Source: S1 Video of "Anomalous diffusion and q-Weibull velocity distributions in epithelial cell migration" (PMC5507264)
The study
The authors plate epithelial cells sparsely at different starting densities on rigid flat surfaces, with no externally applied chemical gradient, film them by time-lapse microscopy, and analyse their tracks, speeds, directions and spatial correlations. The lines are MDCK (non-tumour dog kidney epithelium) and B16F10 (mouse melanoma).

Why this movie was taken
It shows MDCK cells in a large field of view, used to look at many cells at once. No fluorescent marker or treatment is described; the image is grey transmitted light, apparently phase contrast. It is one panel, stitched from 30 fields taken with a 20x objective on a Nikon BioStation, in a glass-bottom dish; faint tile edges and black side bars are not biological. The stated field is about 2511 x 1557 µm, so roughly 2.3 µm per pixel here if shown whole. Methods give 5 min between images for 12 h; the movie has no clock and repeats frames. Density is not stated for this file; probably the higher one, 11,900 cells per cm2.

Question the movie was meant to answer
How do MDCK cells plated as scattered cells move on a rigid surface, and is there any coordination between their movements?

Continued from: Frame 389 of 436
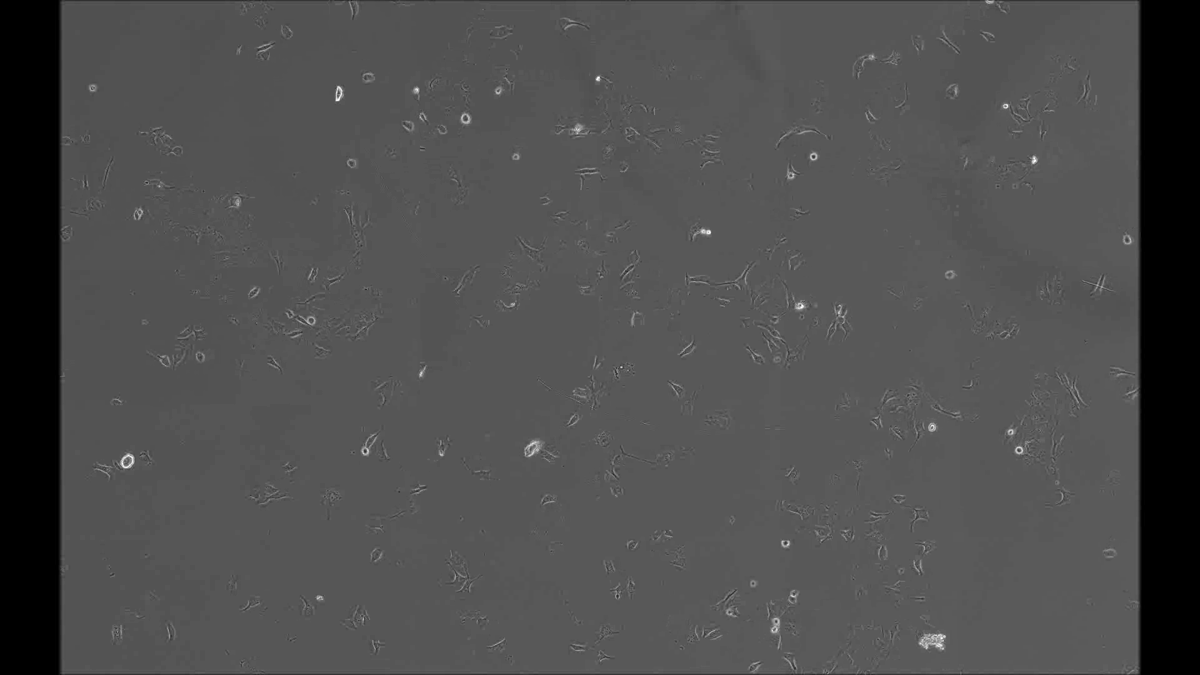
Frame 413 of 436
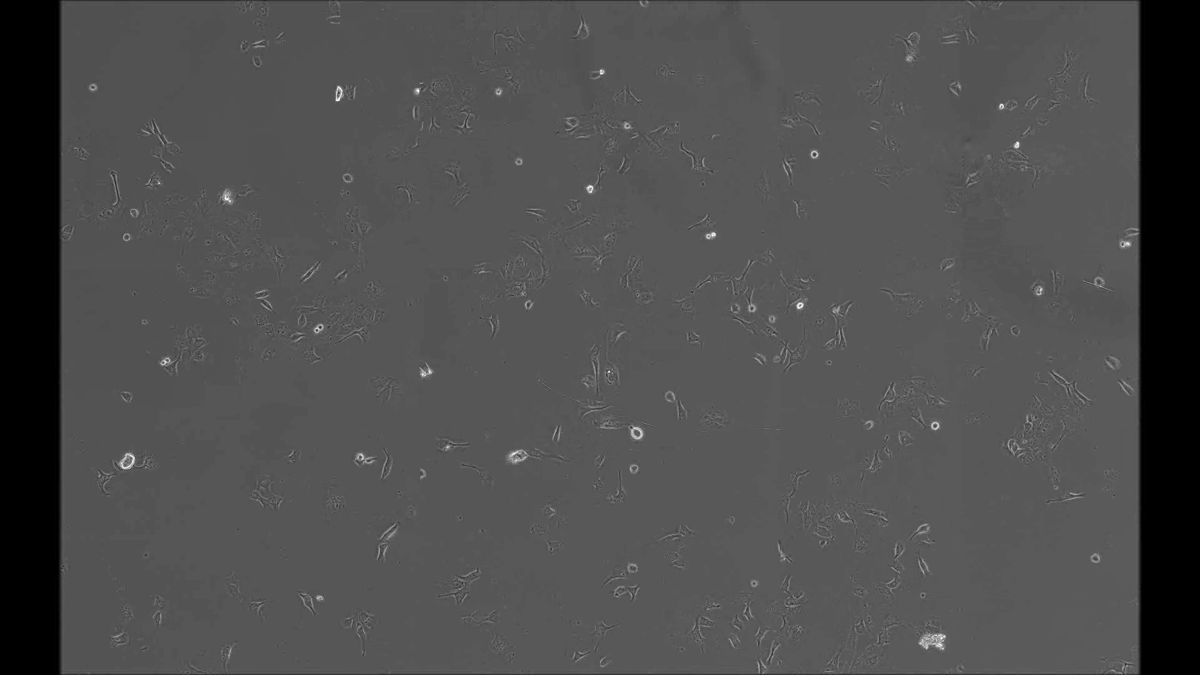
Division keeps feeding daughters into loose MDCK groups, while other cells round without dividing cleanly. Left of top centre, a sphere becomes a doublet early and soon dims, as expected for cytokinesis and respreading; the tethered doublet near the bottom also flattens early among long neighbours. Beside the right-hand group, two rounded cells each become paired bodies, one of them in a short row with a third, smaller sphere, then dim late into the group's edge, which makes division likely.

Right of the central clump, a very long cell at the end of a thin process shortens within about 5 min into a large sphere late, probably by releasing adhesions as cortical myosin tightens. Mitotic entry is likely but unproven. Below the upper chain, another cell brightens early, stays lumpy, then shrinks into a compact sphere without resolved daughters, so blebbing or early death is possible.

The central group curves around a bare gap, its flat cells again distinct, which supports my view that it had not dispersed. Alignment stays local, with no field-wide direction.

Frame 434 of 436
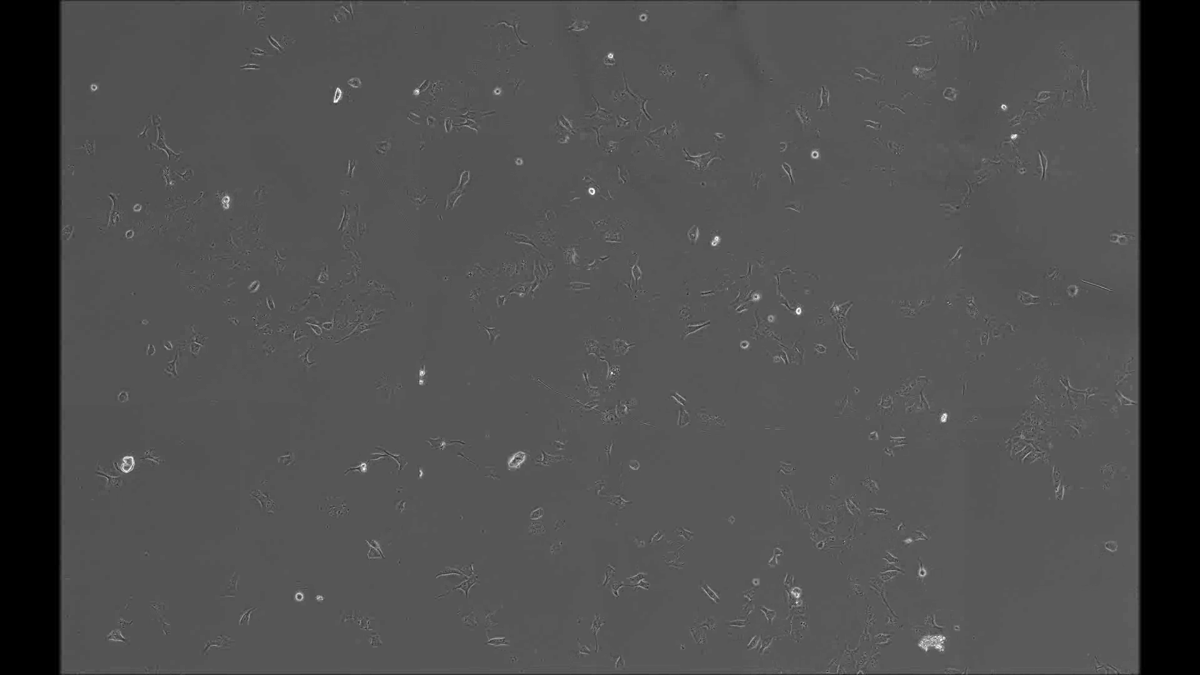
The MDCK cells continue dividing to the end of the movie, but their contacts still have not built a sheet. The large sphere right of the central clump stays round for most of the interval, then quickly becomes smaller, uneven bodies and flattens into low outlines. This strengthens the case for mitosis, although daughters are not cleanly resolved. Two doublets in the left groups give clearer results: each opens into two small flat cells, and one pair moves apart, as expected when daughters rebuild integrin adhesions and crawl.

Other cells enter the rounded state. One below the right-of-centre strand and one at lower left round and stay single; beside the right-hand group, a very long cell collapses into a bright compact body only at the end. Their outcomes are open.

The right-of-centre strand breaks into shorter pieces, so its long survival was not permanent, while one member stretches downward. The left, hooked and right-hand groups are now loose islands of very flat cells, with wide bare ground still between them. Neighbours touch, probably through E-cadherin, but cells farther apart than about 90 µm share no measurable direction over 10–15 min.

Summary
MDCK cells move by repeatedly changing shape, probably through Rac-driven protrusion, integrin adhesion and myosin contraction. Their contacts, probably E-cadherin junctions, join and release neighbours. The movie has no clock, but each image lasts about three frames, which matches 5-min images over 12 h: frame 98 is about 2.6 h and frame 434 about 12 h.

Cells begin as scattered singles, pairs and small loose groups (frame 1). By about 2–3 h (frames 74–98) they have captured neighbours and formed arcs, chains and a dense hooked band. Over roughly 3–6 h (frames 127–214) these groups close, open, stretch and split. Single-cell-wide links often fail, while broader groups last longer; the left network never clearly disperses, and its faintest moments are drops in image detail. Rounding followed by doublets and flattening appears from about 2–4 h (frames 53–98 and 116–152) and continues to the end. At least one doublet merges back and respreads as one cell (frames 257–284), as in failed cytokinesis. Cells cover about a fifth more of the field at frame 419 than at frame 83, and late groups flatten into loose islands, but no continuous sheet forms (frame 434).

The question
The movie answers this largely for short times. Cells remodel their edges quickly, change neighbours and alternate between crawling, stretched and rounded states; moving parts of cells shift at roughly 35 µm/h. Coordination is visible locally: the hooked band aligns its long cells (frame 98), a taut strand joins distant bodies in the upper bridge (frame 214), and chains move or break as connected units (frames 329–347). Field-wide, directions are no more aligned than if they were shuffled. Parts closer than about 90 µm move together weakly (correlation about 0.09, raised by overlap between measured regions), and beyond that distance there is none. Coordination therefore seems contact-dependent and short-lived. Correlations weaker than a few hundredths, or in persistence over hours, would need tracks of whole cells.

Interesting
1. Some bright aggregates act as reservoirs of living cells. The right-hand clump opens into a compact cluster by frame 98 and a looser group by frame 214; another, at upper right, flattens between frames 50 and 87. A later bright mass there formed from flat cells that rounded (frames 155–185) and respread by frame 235, so brightness alone does not mark an old clump. Incomplete dissociation at plating could still seed groups that look self-assembled. I am fairly confident; test with viability dye, lineage tracking and strained single-cell suspensions.

2. A rounded cell keeps thin processes within a strand, becomes a doublet and respreads along it (frames 341–368). In other epithelial cells, retraction fibres guide daughters back into the mother's footprint [PMC7614879], and here they might also preserve a chain. The division is likely, the guidance speculative; test with H2B, E-cadherin and integrin reporters, then cut the processes by laser.

3. The central clump shifts by about 180 µm overall (frames 5–434), while the far-left clump moves less than 20 µm. Attached crawling cells may haul it, or its own cells may move. The displacement is clear, the cause uncertain; test with membrane labels, myosin inhibition and ablation of neighbours.

